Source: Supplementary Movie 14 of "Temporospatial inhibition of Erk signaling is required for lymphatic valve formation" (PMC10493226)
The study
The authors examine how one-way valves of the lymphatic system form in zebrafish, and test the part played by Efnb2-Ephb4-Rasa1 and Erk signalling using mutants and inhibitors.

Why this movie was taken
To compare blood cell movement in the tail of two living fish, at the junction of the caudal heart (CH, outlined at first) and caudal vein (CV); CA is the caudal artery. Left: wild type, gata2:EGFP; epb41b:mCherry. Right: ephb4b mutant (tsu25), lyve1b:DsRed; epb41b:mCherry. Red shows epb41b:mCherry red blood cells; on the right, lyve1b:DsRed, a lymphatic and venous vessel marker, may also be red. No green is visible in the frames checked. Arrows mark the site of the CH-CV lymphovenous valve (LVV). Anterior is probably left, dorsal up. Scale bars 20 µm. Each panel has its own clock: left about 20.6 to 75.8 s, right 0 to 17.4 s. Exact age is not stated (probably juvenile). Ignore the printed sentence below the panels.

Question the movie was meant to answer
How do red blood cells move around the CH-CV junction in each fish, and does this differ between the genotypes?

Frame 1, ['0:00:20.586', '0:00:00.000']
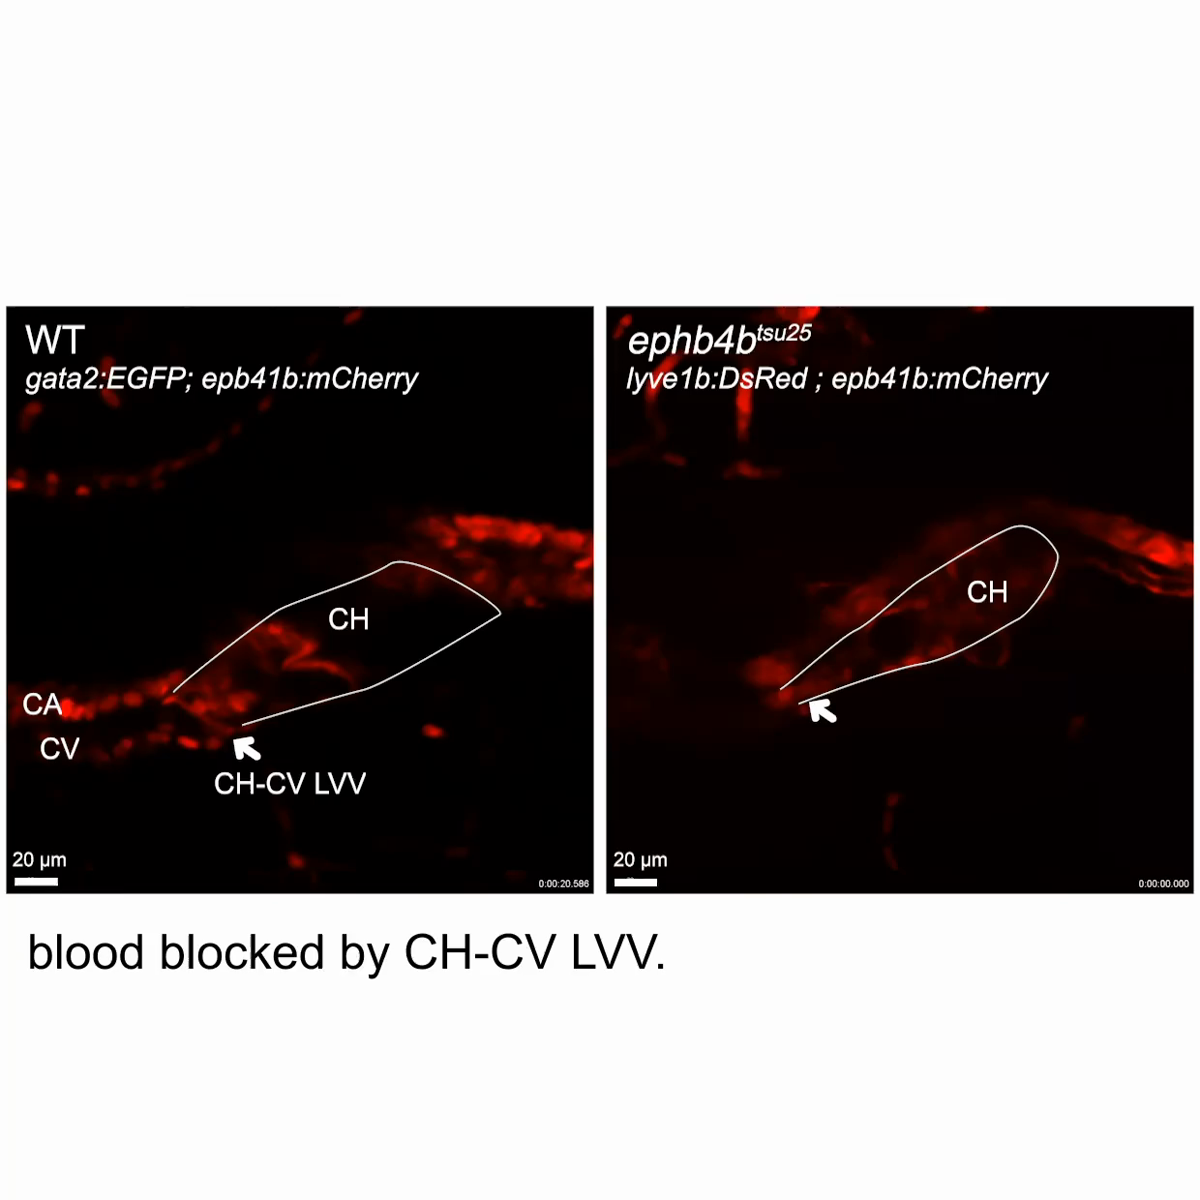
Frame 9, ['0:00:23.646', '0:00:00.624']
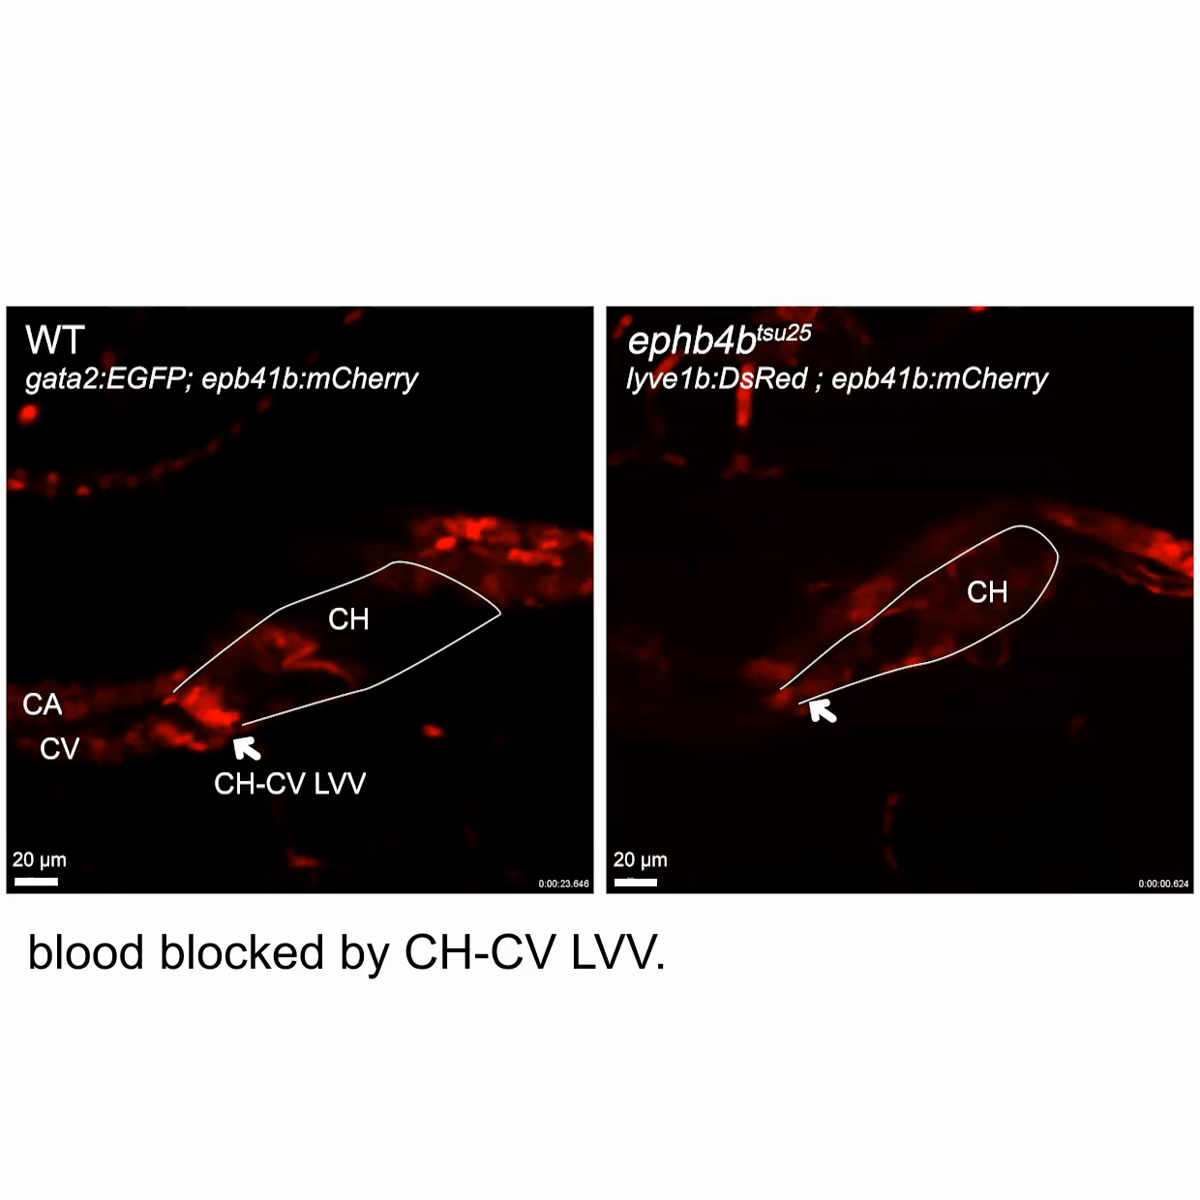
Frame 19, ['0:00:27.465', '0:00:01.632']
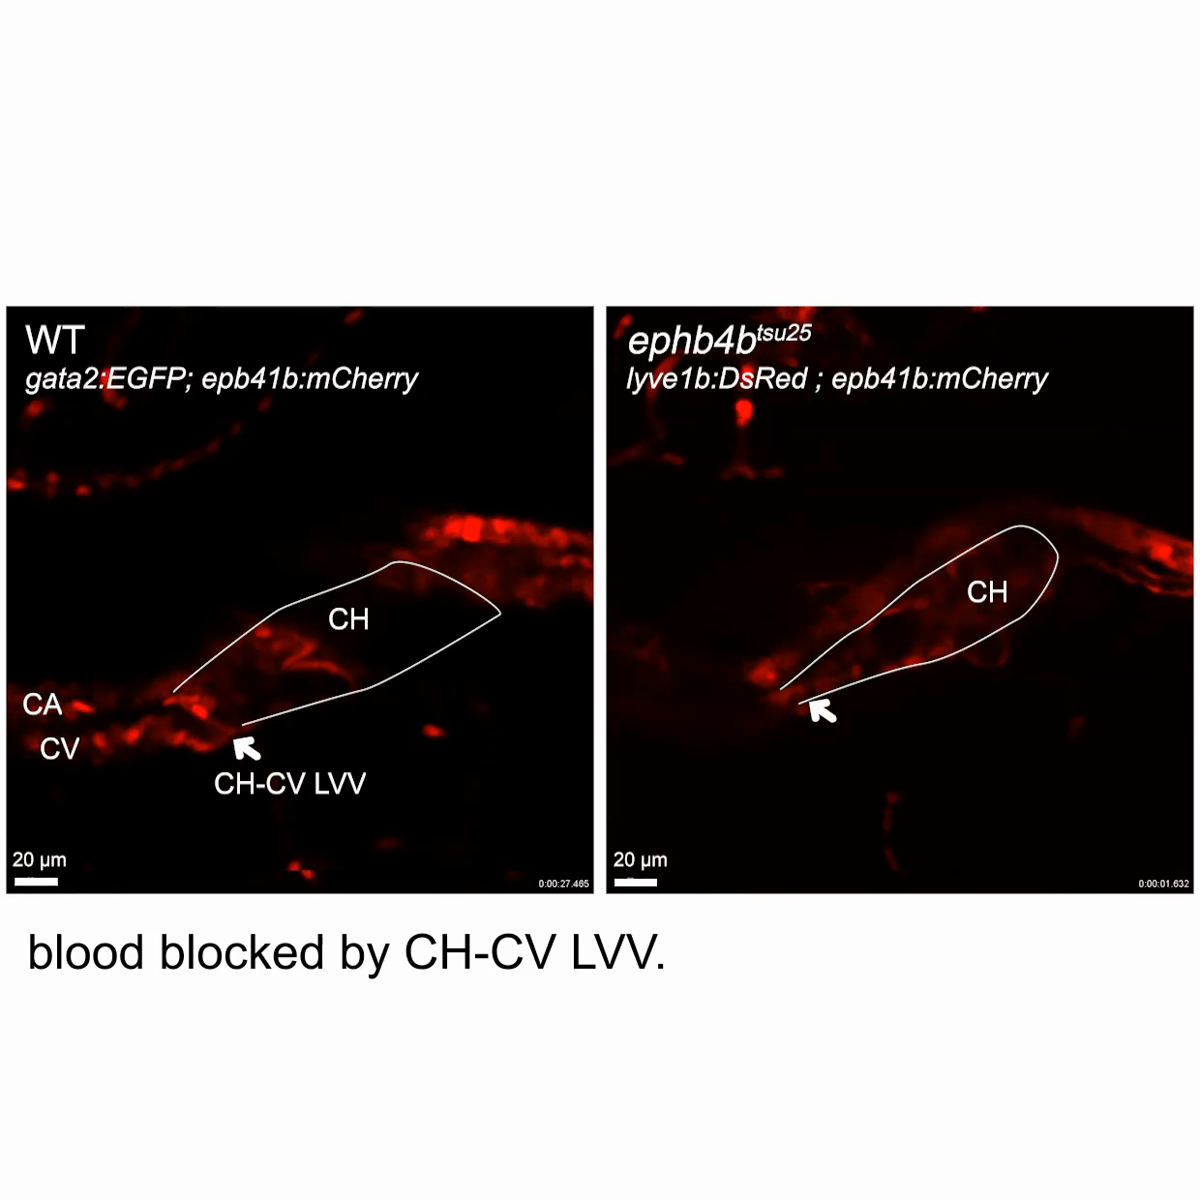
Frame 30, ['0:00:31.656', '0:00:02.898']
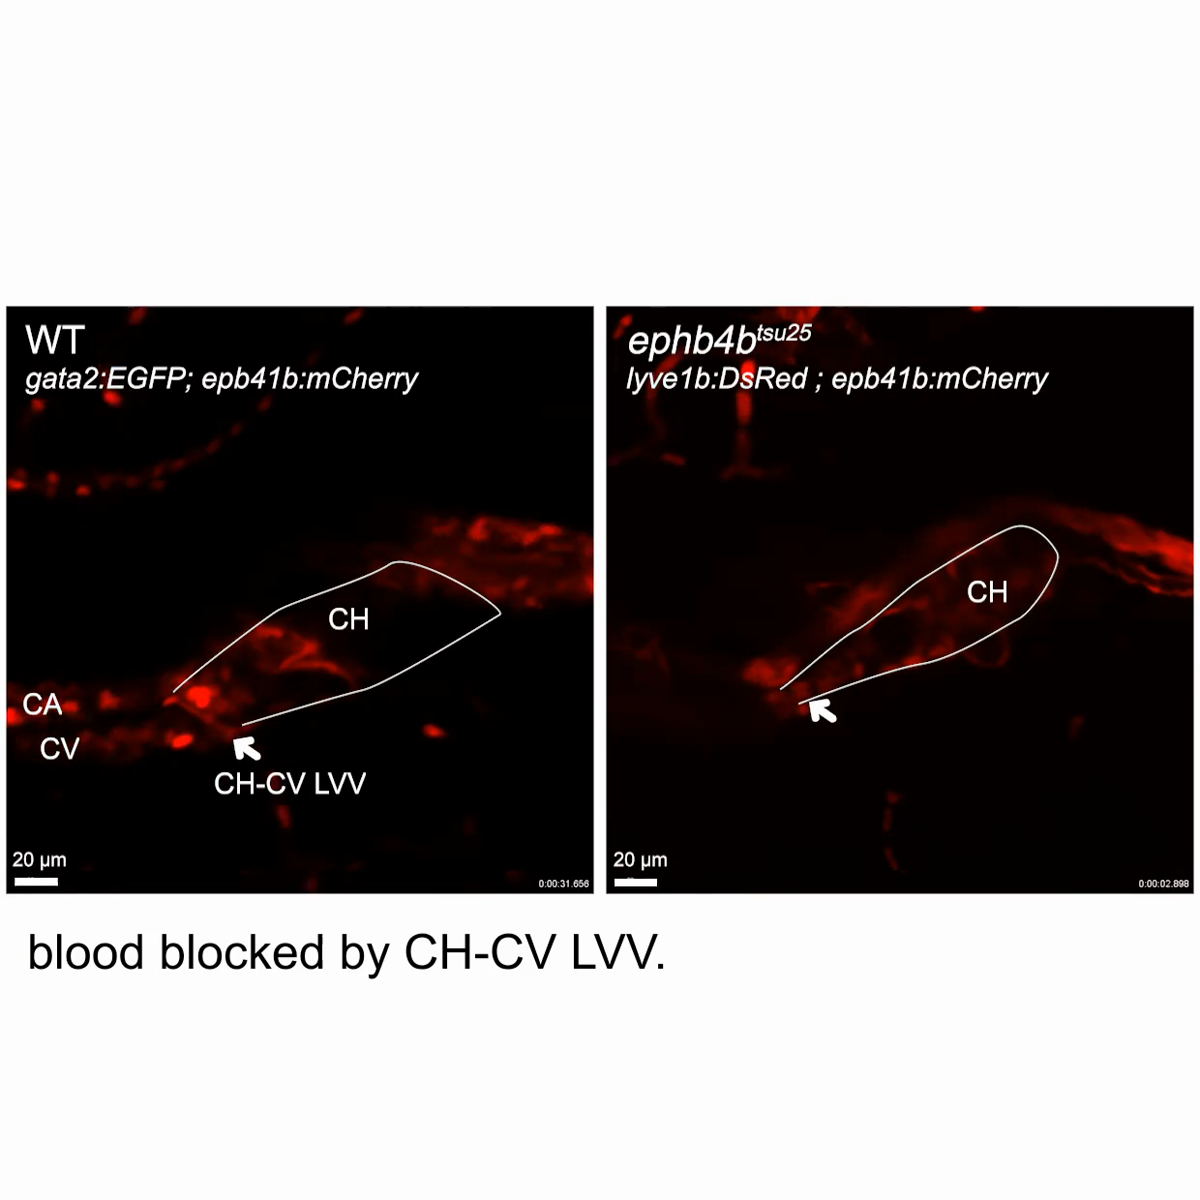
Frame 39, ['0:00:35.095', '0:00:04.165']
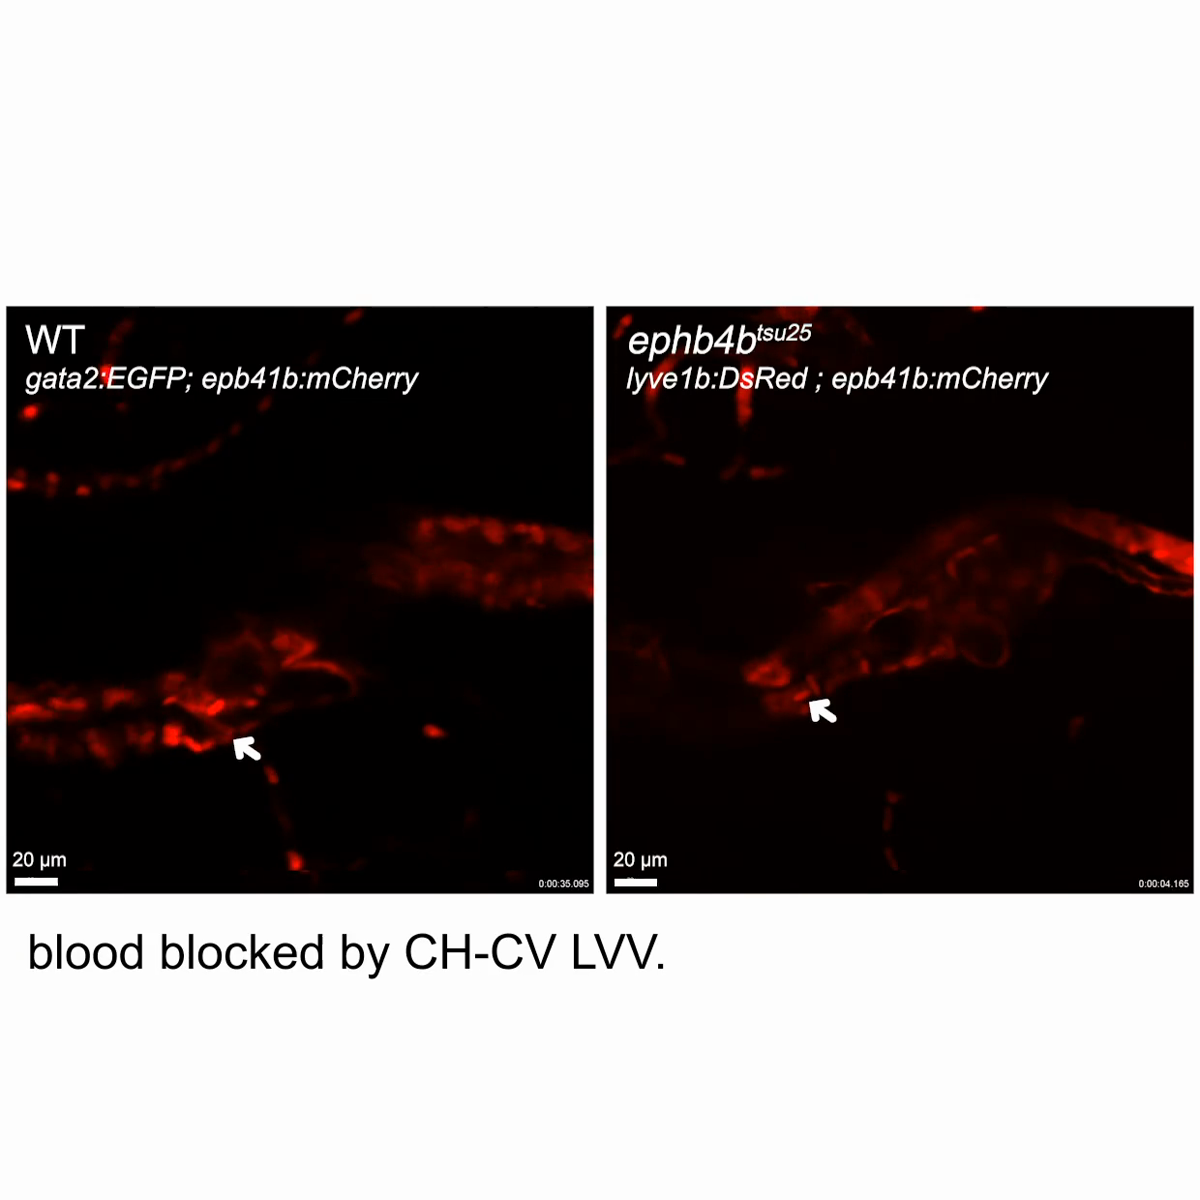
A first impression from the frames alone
The mutant's inflow has no visible venous stream on the head side; blood from the dorsal vessel may turn back into the chamber. Seen: in the wild type two rows of cells fill CA and CV anterior to the junction. In the mutant the same region is nearly dark, while the dorsal vessel is bright posteriorly and ends in a patch just at the junction, where the invading file starts. Inference: the file may be fed by blood arriving along the dorsal border and making a U-turn at the junction, turning the chamber into a blind or recirculating side pocket. It need not be reflux from a pressurised anterior vein. Poor anterior perfusion, or a vein out of the focal plane, would also explain the darkness, and reduced flow would make the two fish unequal in venous pressure.

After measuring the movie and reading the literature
The dark vein is blurred, not empty
In one mutant fish the head-side vessels probably look dark because they lie out of focus, and the bright dorsal vessel carries blood tailward, away from the junction, so blood arriving along it is unlikely to be turning back into the chamber.

Limits first. This is one mutant fish in one plane. No cell was followed from a vessel into the chamber, no z-stack of this fish exists among the movies opened, and Supplementary Fig. 10, which shows this experiment, could not be displayed.

The first reader saw that the mutant's head-side vessels look dark and suggested that blood from the dorsal vessel turns back into the caudal heart. The darkness is real; the explanation is not supported.

The region is dimmer than in wild type but not empty. Two blurred bands, placed like artery and vein, run forward at 3-4 times background and flicker far more than background. Both lose sharpness at about the same place, as expected if the tail leaves the focal plane.

Direction is the strongest evidence. In the bright dorsal vessel, texture moves tailward, away from the junction, in 72 of 73 frame pairs, and 25 of 25 in the early frames; shuffled frames give about half. The shift grows in step over one to three frames (16, 32, 49 px), so it is not a sampling illusion, and it pulses, median 38 um/s. With the paper's anatomy, this is best read as the caudal artery. Its blood must then come from the dim upper band, so darkness there cannot mean no flow. That last step is inference: the dim band itself gave no usable motion, and the short patch alone is tailward in only 49 of 73 pairs, headward in 23.

The ventral band moves headward, the normal venous direction, in 57 of 72 pairs, tailward in 8, above a shuffled control. It is weak early (median -1.5 px) and in the second half (-5 px), so intermittent slow flow is possible.

A dark gap separates patch and junction in 54-69 of 74 frames on three lines, and nearly fills in 7 at most. In the six most filled frames and their neighbours I saw no cell cross, but a small arterial leak is not strictly excluded.

At the mouth, ventral streaks run headward while dorsal-side cells shuttle and join the file. The one tracked lead cell advances 15 um in 12.7 s. This fits the authors' account: without the valve, venous cells enter the caudal heart (n = 3 in the paper). Mouse and human EPHB4 work describes the same type of valve failure. Which venous branch feeds the file is untested.

What may be left is modest: the vein outside mostly keeps flowing headward, so entry may be a slow side-leak rather than reversal of the vein. The first reader's own caution about focus was right.

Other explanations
1. U-turn of dorsal-vessel blood into the chamber (first reader), 6%. For: the patch touches the junction visually, the gap nearly fills in up to 7 of 74 frames, and patch-only motion is headward in 23 of 73. Against: the vessel flows away from the junction in 72 of 73; no crossing cell was seen in the six most filled frames and their neighbours. A leak from the artery straight into the mouth is a sub-case and is not strictly excluded.
2. Poor anterior venous perfusion, 8%. For: low brightness; near-zero shift in the early frames and -5 px in the second half. Against: headward in 57 of 72, and the artery beside it is equally dim yet must be flowing.
3. Whole caudal vein reversed into the chamber, 6%. For: the file advances tailward; 8 of 72 lower-band pairs are tailward. Against: 57 of 72 headward.
4. Small ventral tributary at the arrow feeding the file, about 25% as a variant of the venous-mouth explanation. For: headward ventral streaks begin under the arrow and a wild-type tributary reaches the same place. Against: none was traced into the chamber, and the mutant's in-focus ventral capillary is static.
5. Lower band is only static lyve1b:DsRed vein wall, 5%. For: that label is present. Against: moving texture above the shuffled null.

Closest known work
PMC10493226 (opened; nearest): same movie, red cells from CV entering the CH in the mutant. It differs in that the passages read give no measured direction in artery and vein and do not mention the focal plane. What is left as new is only a flow-direction measurement in one fish.
PMC4966301 (opened, passages): mouse Ephb4 loss gives failed lymphovenous valves and blood-filled lymphatics; no cell tracking in the passages read.
PMC8492339 (opened, passages): EPHB4 mutations cause human venous valve aplasia and reflux.
PMC4403310 (opened, passages): EphB4 kinase signalling is needed for mouse lymphatic valves; different organ, no caudal heart.
Five searches returned nothing on a recirculating caudal heart.

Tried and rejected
Brightness correlation between regions: uninformative (patch-junction r = 0.11; all |r| 0.34 or less). Lower band at lag 1: dominated by compression blocks (shift 0 fine, -3 coarse); lags 4-5 hit the search limit. Upper anterior band: no usable motion. Patch alone: 49 of 73 tailward, 23 headward, too short a window to stand alone; my earlier statement that the patch simply flows tailward is narrowed. Earlier statement that a dark line is present in all inspected frames is replaced by counts. Wild-type artery direction unreliable at 0.38 s sampling (-5 px at 0.28), so not compared. Positive control: the in-focus wild-type vein gives a clear headward -24 and -49 px at lags 1 and 2. Matched venous flow between fish not assessed; clocks and focus differ.

